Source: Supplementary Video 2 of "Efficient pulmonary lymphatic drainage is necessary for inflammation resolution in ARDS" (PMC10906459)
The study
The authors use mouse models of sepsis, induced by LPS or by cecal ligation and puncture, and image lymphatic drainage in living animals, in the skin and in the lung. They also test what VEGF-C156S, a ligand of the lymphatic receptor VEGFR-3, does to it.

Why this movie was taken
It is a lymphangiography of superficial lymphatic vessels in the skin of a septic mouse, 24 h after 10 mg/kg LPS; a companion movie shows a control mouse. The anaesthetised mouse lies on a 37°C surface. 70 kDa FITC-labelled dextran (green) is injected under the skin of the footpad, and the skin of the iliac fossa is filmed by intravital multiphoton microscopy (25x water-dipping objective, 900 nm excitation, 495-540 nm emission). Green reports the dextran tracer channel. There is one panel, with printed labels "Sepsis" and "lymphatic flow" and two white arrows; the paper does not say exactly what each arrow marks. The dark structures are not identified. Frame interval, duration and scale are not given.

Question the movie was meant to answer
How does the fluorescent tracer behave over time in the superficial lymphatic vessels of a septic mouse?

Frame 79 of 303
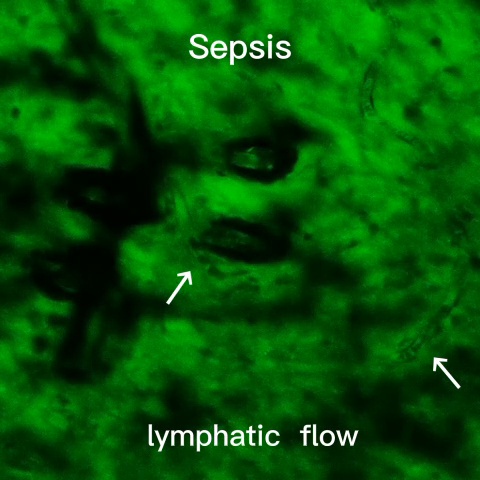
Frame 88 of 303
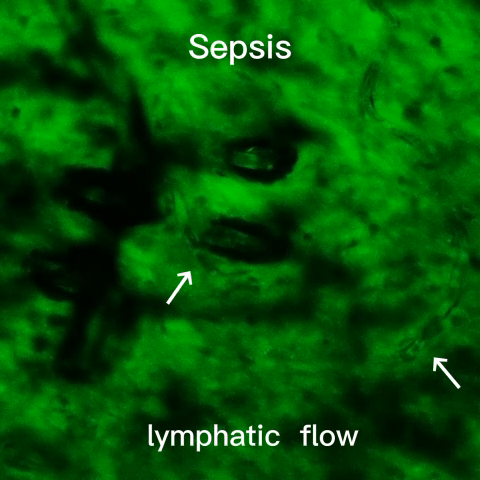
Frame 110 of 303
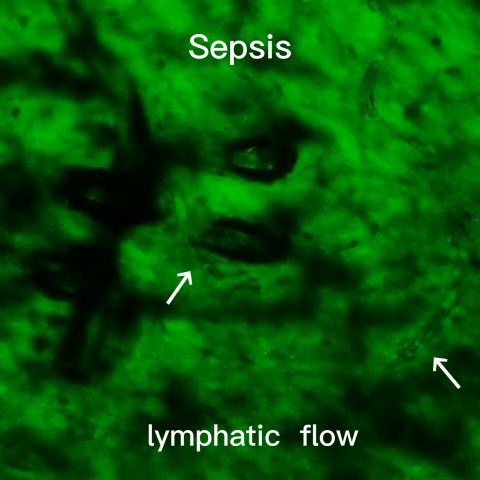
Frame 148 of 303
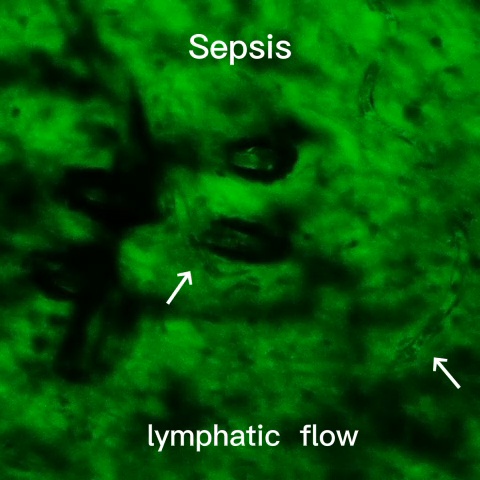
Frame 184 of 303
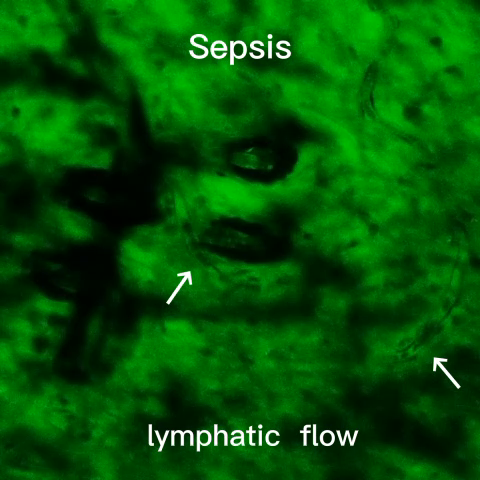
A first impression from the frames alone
Two separated vessel segments move their stalled contents in lockstep. Seen: each creep, jerk and retreat in the far vessel is matched by a shift along the follicle path in the same distinct image, through many reversals (matching advances at 88 and 271, a lurch near 260). The notes give a rank correlation of about -0.8 in the chosen axes. Inference: the arrows may mark the visible ends of one channel that dips out of focus, with net creep from the far vessel, under the follicle and up past its near end. Near-incompressible fluid in one tube would give this coupling. A shared pressure source is the alternative.

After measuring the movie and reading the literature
Two stalled skin vessel stretches move in step
In one movie of one septic mouse, the stalled contents of two thin skin vessel stretches crept forward and back together (40 of 42 larger steps went the same way) while the tissue stayed still; what joins them is unseen, and the dark, cell-like trains may be in blood capillaries rather than lymphatics.

The movie is presented as obstructed lymph flow in the skin of a mouse 24 h after LPS. What joins the two arrowed stretches, and whether they are lymphatic or blood vessels, cannot be tested here: there is no z-stack, marker, scale or occlusion. What can be tested is whether their contents move together.

They do, in this one pair, movie and mouse. Each distinct image is held three frames; kymographs along both paths show bands that creep, jerk and retreat together. From frames 64 to 291, steps correlate at r=0.865 (76 steps; best of 10,000 shuffles 0.40). Of 42 far steps above 2 px, 40 have the same sign in the near stretch, including 15 of 16 backward ones. Patches of tissue and both follicles move about 0.1 px per step; removing this leaves r at 0.86-0.87, and an injected shift is recovered. Drift is excluded as the source.

The match is not perfect. Seven of 66 steps disagree in sign. A weaker correlation (0.36) appears with the near stretch one image later, which scan order could explain. The slope falls from 0.82 to 0.70 between halves. Fast flow before the stall is clear only in the far stretch.

One vessel dipping out of focus is the simplest reading (0.55), but branches sharing a pressure source remain open (0.3). A lower-left spot shares the slow trend but not the steps; the upper vessel changes too fast to track.

I lean towards blood capillaries (0.65): dark beads one vessel-width across, in a narrow tube, joined apparently to a vessel with fast contents. Dextran-filled tissue makes unlabelled cells appear as shadows, a known way to follow red cells. Against this, the near lumen is slightly brighter than its flanks and control lumens are clearly bright, which a tracer-filled lymphatic would also give. The control shows no sustained stall in three paths, but one field per condition cannot assign the stall to sepsis.

The paper reports discontinuous flow; in the passages read it does not describe reversals or coupling. Most of its figures were not opened. Stopped and intermittent capillary flow in sepsis is known from muscle. If these are capillaries, what is new is the skin site and the stepwise coupling, which conservation of volume predicts. The useful caution is that this movie alone does not establish lymphatic obstruction. A plasma label, a Prox1 reporter and a z-stack would settle it.

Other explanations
A. Parallel branches or separate vessels sharing a pressure source: 0.3. For: little delay also fits; no join is seen. Against: similar step size and net creep. The upper vessel's r of -0.11 is weak evidence because its steps were poorly measured (match quality 0.33). A lower-left spot shares the slow trend (cumulative rho -0.73 and 0.81), which leans towards a shared driver or common drift, but not the steps (rho -0.03, -0.10).
B. Lymphatics carrying cells, as labelled: 0.3. For: label, footpad tracer, bright control lumens, slightly bright near lumen. Against: narrow bore, single-file dark beads, fast contents in the adjoining vessel.
C. Tissue drift, focus or scan artefact as the source of the coupling: <0.02. Scan order may explain the small near delay.
D. Looped frames: <0.02, apart from the 3-frame hold.
E. Matching bias: <0.03; bands are visible by eye in both kymographs.

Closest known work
Nearest opened: PMC4634189 (passages): septic rat muscle, capillaries scored continuous, intermittent or stopped; stopped density 3.6 to 8.7 caps/mm. Same if these are capillaries: arrested red cell trains in sepsis. Differs: tissue, method. Left as new: skin, and stepwise coupled reversals in two stretches, not found in the passages read.
PMC2206412 (passages): septic mouse muscle, about 22% fewer perfused capillaries; intermittent flow not assessed.
PMC8341626 (passages): 70 kDa dextran negative contrast by two-photon, footpad FITC-dextran included; red cell shadows used to measure blood flow. Same imaging principle; marrow and lymph node.
PMC10495839 (passages): brain capillary stalling; coupled segment motion not found in passages read.
Abstract only: PMC8452004, erythrocyte cargo makes blood vessels easy to see, lymphatics are not; PMC6750893, red cells in brain capillary networks.

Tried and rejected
Whole-frame registration gave exactly zero, probably pinned by the fixed text; replaced by patches with an injected shift. One patch script failed. Upper-vessel step tracking failed (match quality 0.33), so only persistence is used. Lower-left spot: slow trend shared, no step coupling. Dark episodes at frames 13-18 and 55-60: not duplicated images. Step-size ratio against cross-section: inconclusive, both widths 7.5 px. Withdrawn from my first draft: that coupling occurs only at zero lag, that both stretches flow fast before the stall, and that no lumen is brighter than its surroundings.

